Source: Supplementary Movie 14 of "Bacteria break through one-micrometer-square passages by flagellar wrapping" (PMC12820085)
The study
The authors compare how bacteria with flagella at the cell pole, including the stinkbug gut symbiont Caballeronia insecticola and the related Burkholderia anthina, swim in open liquid and in channels about 1 µm wide. They also ask what mechanical properties of the flagellum, including the hook (the roughly 60 nm piece joining motor to filament), matter for this.

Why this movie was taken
It belongs to the measurements of hook flexibility. Cells were labelled with an amine-reactive fluorescent dye that makes the cell body and flagellar filaments visible (shown in grey), attached to a collodion-coated coverslip, and treated with 50 µM CCCP, which stops flagellar rotation. Left panel: C. insecticola; right panel: B. anthina. No mutants are named for this movie. Fluorescence microscopy, captured at 5 ms intervals; the printed clock runs from 0.000 to 3.000 s. Whole field 10.4 µm × 3.9 µm (both panels together, judging by the frame shape).

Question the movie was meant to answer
With the motor inactive and the cell fixed in place, does the filament's position or angle change over time, and how do the two species compare?

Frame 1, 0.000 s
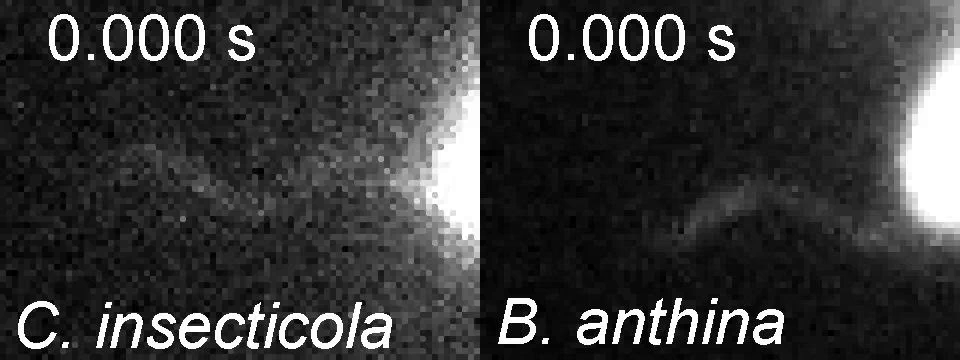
Each bacterium carries a helical flagellar filament at its pole, joined by the short hook to a rotary motor in the envelope. Normally, ion flow through the stators turns the motor, and the hook acts as a universal joint, passing torque to the filament while letting it point at an angle to the motor axis. CCCP carries protons across the membrane and collapses the proton motive force, so the motor should be unpowered here. With the body stuck to the glass, any remaining swing of the filament should come mainly from thermal collisions with water, resisted by the hook's bending stiffness: a softer hook should allow wider angular wander.

At this moment, both cells hold an extended filament that keeps its wave, as expected of a rigid flagellin helix, with a projected period of roughly 2 µm. The B. anthina filament can be followed almost to the heavily labelled cell body. The C. insecticola filament is fainter and is lost near the body, perhaps because it lies out of focus or is blurred by motion, so its attachment is inferred. The hook is far too small to resolve; the filament serves as its pointer. One frame cannot show motion, so neither hook's flexibility can be judged yet.

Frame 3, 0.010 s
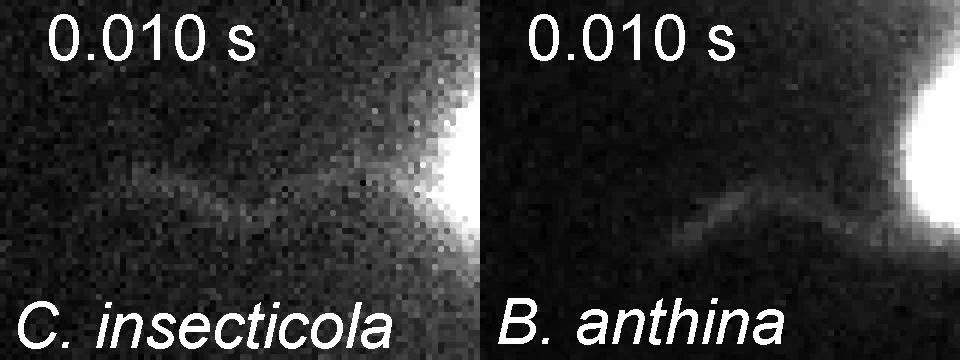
The C. insecticola filament is probably swinging passively about its base. Its outer crest has shifted sideways by roughly 0.2–0.3 µm in 10 ms, while the next trough has moved less and the body has stayed in place. Displacement that grows toward the tip is what bending at a compliant hook would give, and a swing of a few degrees is a plausible size for thermal kicks on a filament this long. A small roll of the helix about its axis could also shift the crests, and the signal is noisy, so one step cannot separate the two.

The filament can now be followed through another crest to the cell body, which supports the attachment inferred earlier and suggests that the basal part has come into focus or is less blurred.

The B. anthina filament keeps almost the same position and angle. Its hook may be stiffer, but contact with the glass could also hold it, and 10 ms is too short to compare the species.

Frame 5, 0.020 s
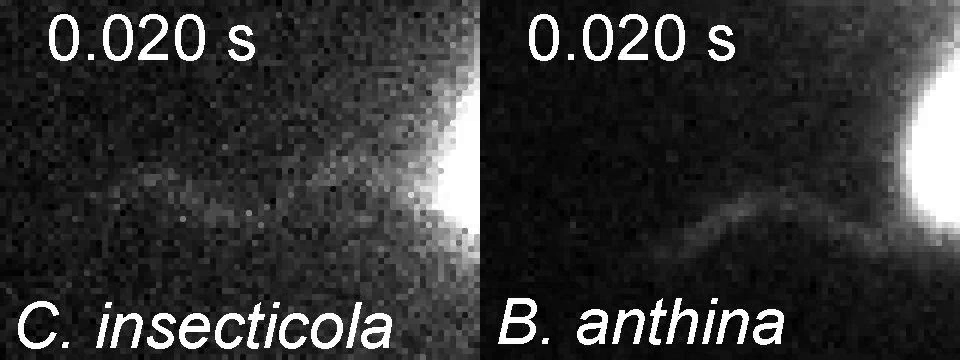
The C. insecticola filament shows no clear further swing. Its outer crest and trough stay within about 0.1–0.2 µm of their last positions, too little to separate from noise in so faint a filament. It has not visibly continued its earlier displacement, which would fit irregular thermal kicks better than steady motor rotation, although two intervals cannot settle this. The stretch leading toward the body is patchier again, so the clearer basal part seen earlier was probably a transient gain in focus or signal.

The B. anthina filament changes slightly in its outer part: the limb beyond the crest is visible about 0.2–0.3 µm farther out and lies at a slightly shallower angle, while the part near the body barely moves. The rigid filament may have tilted or rolled a little, bringing more of its end into focus. If so, the outer part is not completely pinned to the glass, but hook stiffness still cannot be compared between species.

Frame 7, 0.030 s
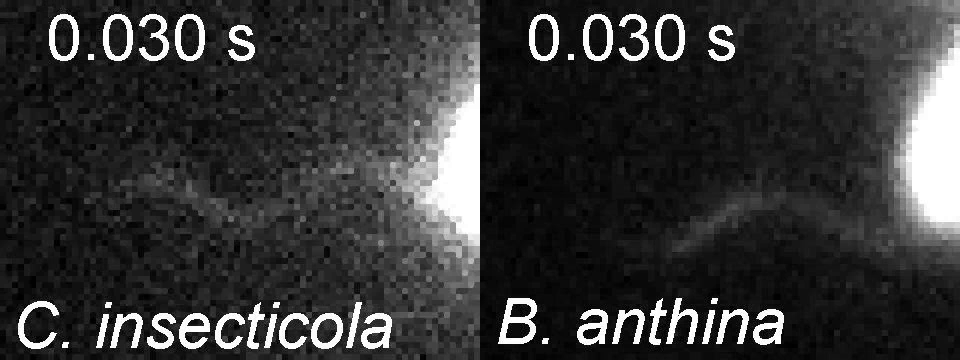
The unpowered flagella make only small, uncertain movements over this interval. In C. insecticola, the filament is again traceable through the trough and inner crest to the cell body. This recovery shows that the earlier loss near the base was temporary, from focus, blur or noise, and strengthens the case for attachment there. The limb between outer crest and trough lies perhaps 0.1–0.2 µm nearer the body, but the outer crest barely shifts. A slight thermal roll or tilt could do this, although the change is close to the noise. A further wide swing at the hook is not evident.

The B. anthina filament keeps its overall path. Its outer limb is sharper and slightly steeper, and its visible end no longer reaches quite as far, so the earlier apparent extension did not persist. This fits a small reversible tilt or roll, or just a change in focus. Neither filament shows progressive rotation, as expected with CCCP, but 30 ms is still too short to compare hook stiffness.

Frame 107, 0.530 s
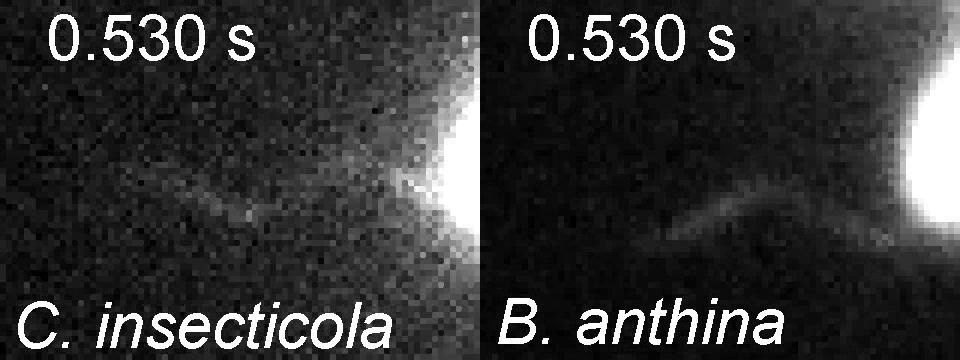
Over this half second both unpowered filaments wobble continually about a nearly constant direction, as thermal kicks against an elastic restraint would produce. Their similar posture at the start and end therefore hides real movement. The C. insecticola filament swings repeatedly across about 6° in total, with excursions of 3–4° that come and go within tens of milliseconds. The B. anthina filament covers only about 3°, and its typical spread is around 1° against about 1.6° for C. insecticola. By 0.530 s the C. insecticola crest and trough are back within about 0.1 µm of where they lay at 0.030 s, and the B. anthina crest is displaced by about 0.1 µm.

A filament this long on a completely free joint should, by rough estimate, diffuse through roughly 20° in 0.5 s. Its repeated return to the same angle therefore suggests an elastic hook pulling it back, or contact with the glass. The helix keeps its phase, so there is no net rolling, which fits a stopped motor resisting rotation, although glass contact could do this too. C. insecticola already wobbles more widely, but one cell, a short record and possible adhesion of the B. anthina filament do not yet make that a difference between hooks.

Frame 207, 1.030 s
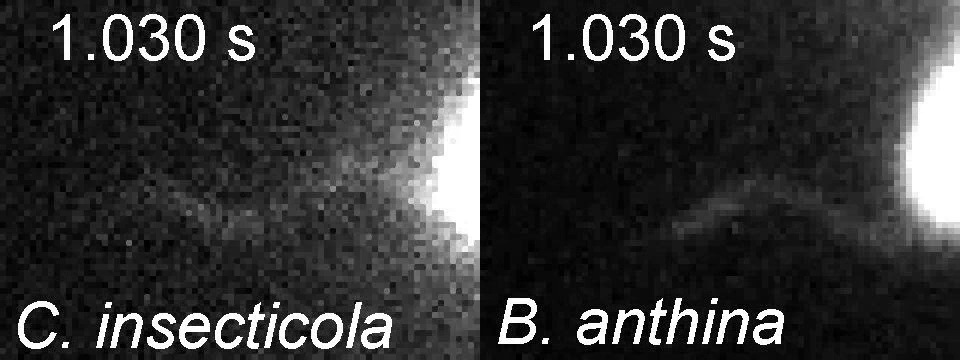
Both unpowered flagella go on wobbling around a preferred direction, so whatever restrains them acts like a spring and not a rigid clamp. The C. insecticola filament dips about 5° to one side twice, near 0.79 s and 0.86 s, and recovers from each dip within about 10–30 ms; its average direction over this half second sits only 2–3° from that of the previous one. At 1.030 s its outer crest lies about 0.2 µm to one side of its place at 0.530 s. The B. anthina filament keeps within about 2.5° of its mean, with a typical spread near 1° against about 2° for C. insecticola.

If the glass is not holding them and all the wobble comes from a 60 nm hook, those spreads would imply bending stiffnesses of roughly 2 × 10⁻²⁵ N m² for C. insecticola and several times more for B. anthina. Published values for peritrichous bacteria disagree: electron microscopy of isolated E. coli and Salmonella hooks gave about 2–5 × 10⁻²⁸ N m², which would allow tens of degrees [PMC6048115], whereas fluctuations on live E. coli motors gave 0.5–1 × 10⁻²⁵ N m² for the torsionally relaxed hook, or about 3–4° [PMC9133114]. The C. insecticola wobble is thus close to the live-cell range. Adhesion could still narrow the wobble, especially in B. anthina.

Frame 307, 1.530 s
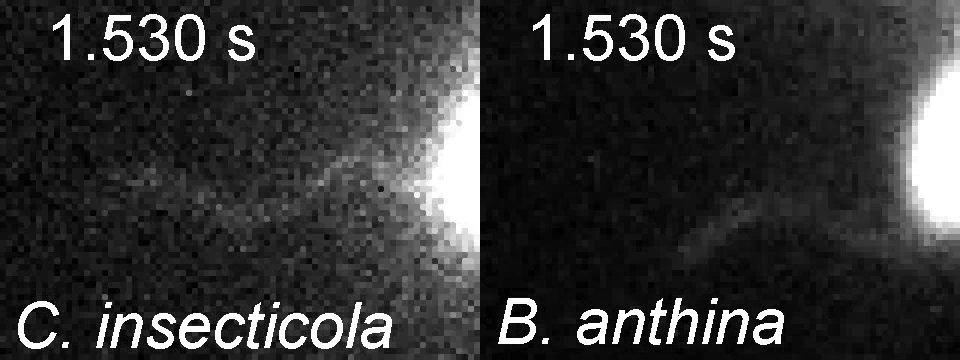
The C. insecticola filament makes its widest swing so far, about 9° in 30 ms between 1.19 and 1.22 s, and falls back to near its average direction within another 20 ms. A kick followed by such quick recovery is what thermal motion against an elastic hook should give; no motor is needed. Around that event it keeps wobbling by about 2°, and at 1.530 s its crests and trough lie within about 0.1 µm of their average places.

At the end of the interval the B. anthina filament has swung too, its largest displacement so far, so the glass is not firmly holding its outer part. Its crest and outer limb have both moved about 0.2 µm to one side within 20 ms, while the part next to the body barely moves and the body stays put. This is a turn of roughly 4° about the base, probably bending at the hook. Because the crest has moved as far as the outer limb and the limb is dimmer, a slight roll or tilt out of focus probably contributes.

The earlier suspicion of firm adhesion in B. anthina is therefore weakened, but C. insecticola still wobbles more over the interval as a whole. Whether the B. anthina bend is elastic depends on its return.

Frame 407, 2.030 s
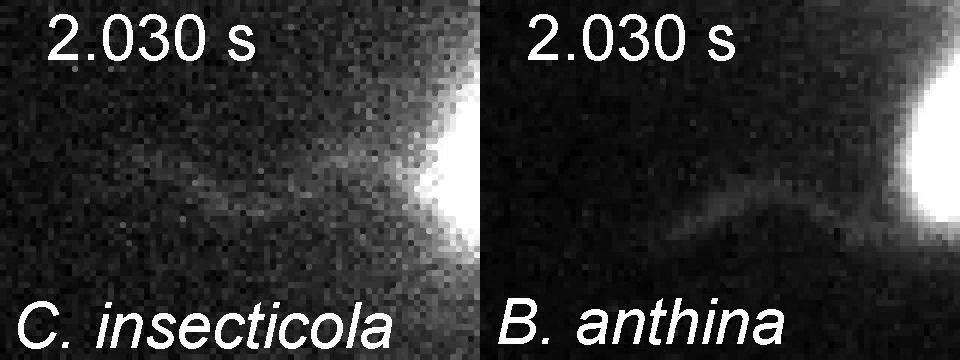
The B. anthina filament springs back quickly, as an elastic restraint near its base would produce. Its swing deepens slightly, to about 5.5° in total by 1.54 s; more than half of it is undone 10 ms later and all of it by about 1.58 s, after which the filament resumes a wobble of about 1° around its usual direction. Its crest and outer limb have recovered roughly 0.2 µm, and the basal end still leads to the same place on the immobile body. The restraint is probably the hook, although glass contact near the base could also contribute.

The C. insecticola filament makes the larger excursion late in the interval. It tilts by about 7° from 1.96 to 1.99 s and peaks again at 2.02 s, when its outer crest lies about 0.4 µm to one side of its place half a second ago, the trough about 0.2 µm and the inner crest about 0.1 µm. This tip-weighted pattern again points to bending near the base. About half of the offset relaxes within the next 10 ms, leaving the outer crest about 0.2 µm displaced at 2.030 s.

Both flagella therefore make reversible excursions without net rolling, but those of C. insecticola are wider and more frequent, with a typical spread of about 2° against 1.2°. A softer hook in C. insecticola would explain this; closer glass contact in B. anthina could as well.

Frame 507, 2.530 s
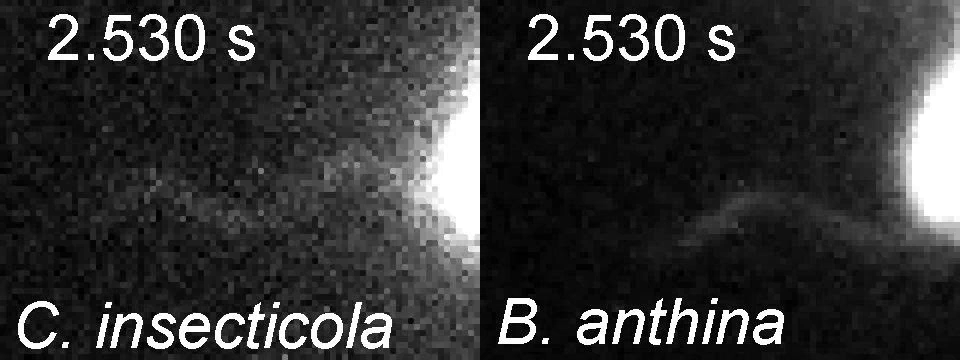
The C. insecticola filament is at its most restless, swinging back and forth across about 11° around its base. It falls back from its earlier tilt by 2.06 s, wobbles on the opposite side until about 2.25 s, reaching about 5° there, and then makes three swings the other way, each of about 5–6°, near 2.28, 2.41 and 2.50 s. Each one recoils within 20–30 ms. In the last recoil, from 2.50 to 2.53 s, the outer crest moves sideways by roughly 0.3–0.4 µm, the trough by about 0.2–0.3 µm and the inner crest by about 0.1 µm, while the body stays fixed. That gradient gives about 7°, probably at the hook, and argues against rolling. The motion carries the filament back through its average direction, so it is a return and not a departure.

I estimate that water drag alone would let thermal motion turn a free filament this long by a few degrees in 30 ms, so such runs need no motor, despite looking directed. The repeated recoil is what a bent elastic joint adds.

The B. anthina filament stays within about 3° of its mean and can be traced to the body. Its wobble, with a spread of about 1.2° against 3° for C. insecticola here, is clearly smaller. This fits a stiffer hook in B. anthina, but also a filament held more closely by the glass.

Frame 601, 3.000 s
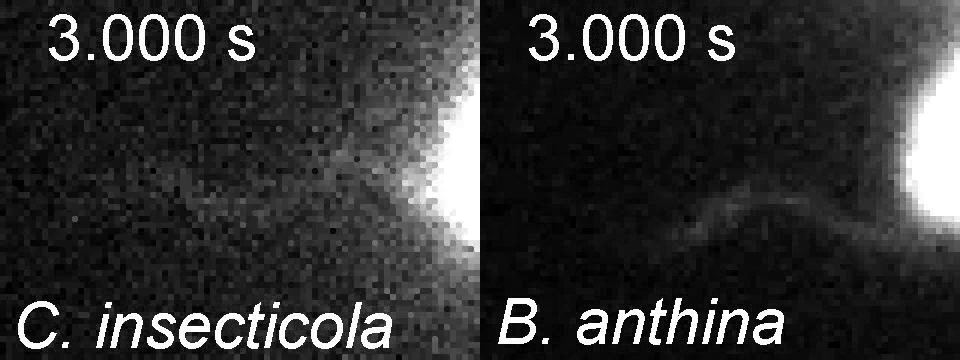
Both hooks probably still act as passive springs, letting the unpowered filaments tremble around a preferred direction. The C. insecticola filament overshoots its average direction by about 4° at 2.56 s and is back by 2.60 s, so its swings recoil. It later tilts 3–4° the other way and flips by about 7° within 10 ms near 2.85 s, then settles again close to its average by 3.000 s. The dimmer outer end there is probably noise or tilt out of focus.

The B. anthina filament makes two dips of about 3–4°, near 2.61 and 2.70 s, each largely undone within 10–20 ms. Its mean direction has crept by roughly 1° since the first second, which may be slow movement of the base or of a glass contact.

Across the 3 s, neither filament rotates or flops, but the C. insecticola filament wobbles more: its angle has a standard deviation of about 2.3°, against about 1.2° for B. anthina, and the difference remains when equal lengths near the base are compared. If hook bending alone set this, the C. insecticola hook would have a stiffness near 1.5 × 10⁻²⁵ N m² and the B. anthina hook about three times more. The former is close to the 0.5–1 × 10⁻²⁵ N m² reported for the relaxed hook in live E. coli, a range its authors found compatible with Vibrio alginolyticus [PMC9133114]. These two cells thus suggest a softer hook in C. insecticola, but glass contact, filament number or filament flexing could mimic it, so ranking the species would need many cells.

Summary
A flagellar motor passes torque to its helical filament through the hook, a short flexible coupling. CCCP collapses the proton motive force, so with the body stuck to the glass, the remaining filament movement is probably thermal, opposed by hook elasticity and any glass contact.

In both species the body stays fixed and the filament keeps its wave while its angle wobbles continually about a nearly constant direction. The C. insecticola filament varies with a standard deviation of about 2.3° and a full range of about 12°. It swings about 4° in the first 10 ms, dips about 5° near 0.79 and 0.86 s, turns about 9° in 30 ms near 1.2 s, tilts 6–7° near 2.0 s, and swings three times by 5–6° between 2.28 and 2.50 s. The B. anthina filament varies by only about 1.2°; its widest turns, about 4–5°, come near 1.54 and 2.70 s. Most excursions in either species are undone within 10–40 ms. The larger C. insecticola swings grow toward the tip, as expected of bending near the base. Neither filament shows sustained rotation.

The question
The movie answers this largely, for these two cells. Yes, the filament's angle changes with the motor inactive, by a few degrees around a preferred direction.

The C. insecticola filament wobbles about 1.5–2 times more widely than the B. anthina filament. The difference is well above measurement error, despite the fainter signal, and remains when equal lengths near the base are compared. Taken at face value, with all the wobble arising in a 60 nm hook, the stiffnesses would be about 1.5 × 10⁻²⁵ N m² for C. insecticola and two to four times more for B. anthina. Fluctuations on live E. coli motors gave 0.5–1 × 10⁻²⁵ N m² for the relaxed hook [PMC9133114].

So the movie supports a more flexible hook in C. insecticola but cannot prove it: there is one cell per species, the attachment points are not resolved, only sideways motion is visible, and glass contact or extra filaments could restrain B. anthina. A softer hook could matter for the symbiont, because a model of polarly flagellated bacteria finds that hook stiffness helps set the torque at which the filament wraps round the body [PMC9021275]. This movie does not show wrapping.

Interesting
First, each filament returns to a preferred direction within roughly 10–20 ms. For C. insecticola this is about the relaxation time I estimate for a filament this long, in water, on a spring of the inferred stiffness. B. anthina, with a shorter visible filament and a narrower wobble, should relax in a few milliseconds, yet recovers over about 10 ms, so drag or sticking near the glass may affect it. Confidence is moderate for the pattern and low for the cause. Full-rate tracking of filaments held at different heights above the glass would test this.

Second, neither helix visibly rolls. Its wave shifts along the axis by no more than about 0.1 µm of a roughly 2 µm period, so the unpowered motor may resist rotation through engaged stators or bearing friction. Confidence is low, because adhesion could also prevent turning. Stator-deletion mutants, with tracking of helical phase, would test it.

Third, each visible strand could contain more than one filament. In another movie of this study, B. anthina cells show more than one strand leaving the body. Parallel hooks would make a bundle swing less, so the apparent stiffness, and perhaps the species difference, would not be that of a single hook. This is a guess for these two cells, since the movie cannot resolve it. Electron microscopy of flagellar number, combined with fluctuation measurements on the same cells, could test it.

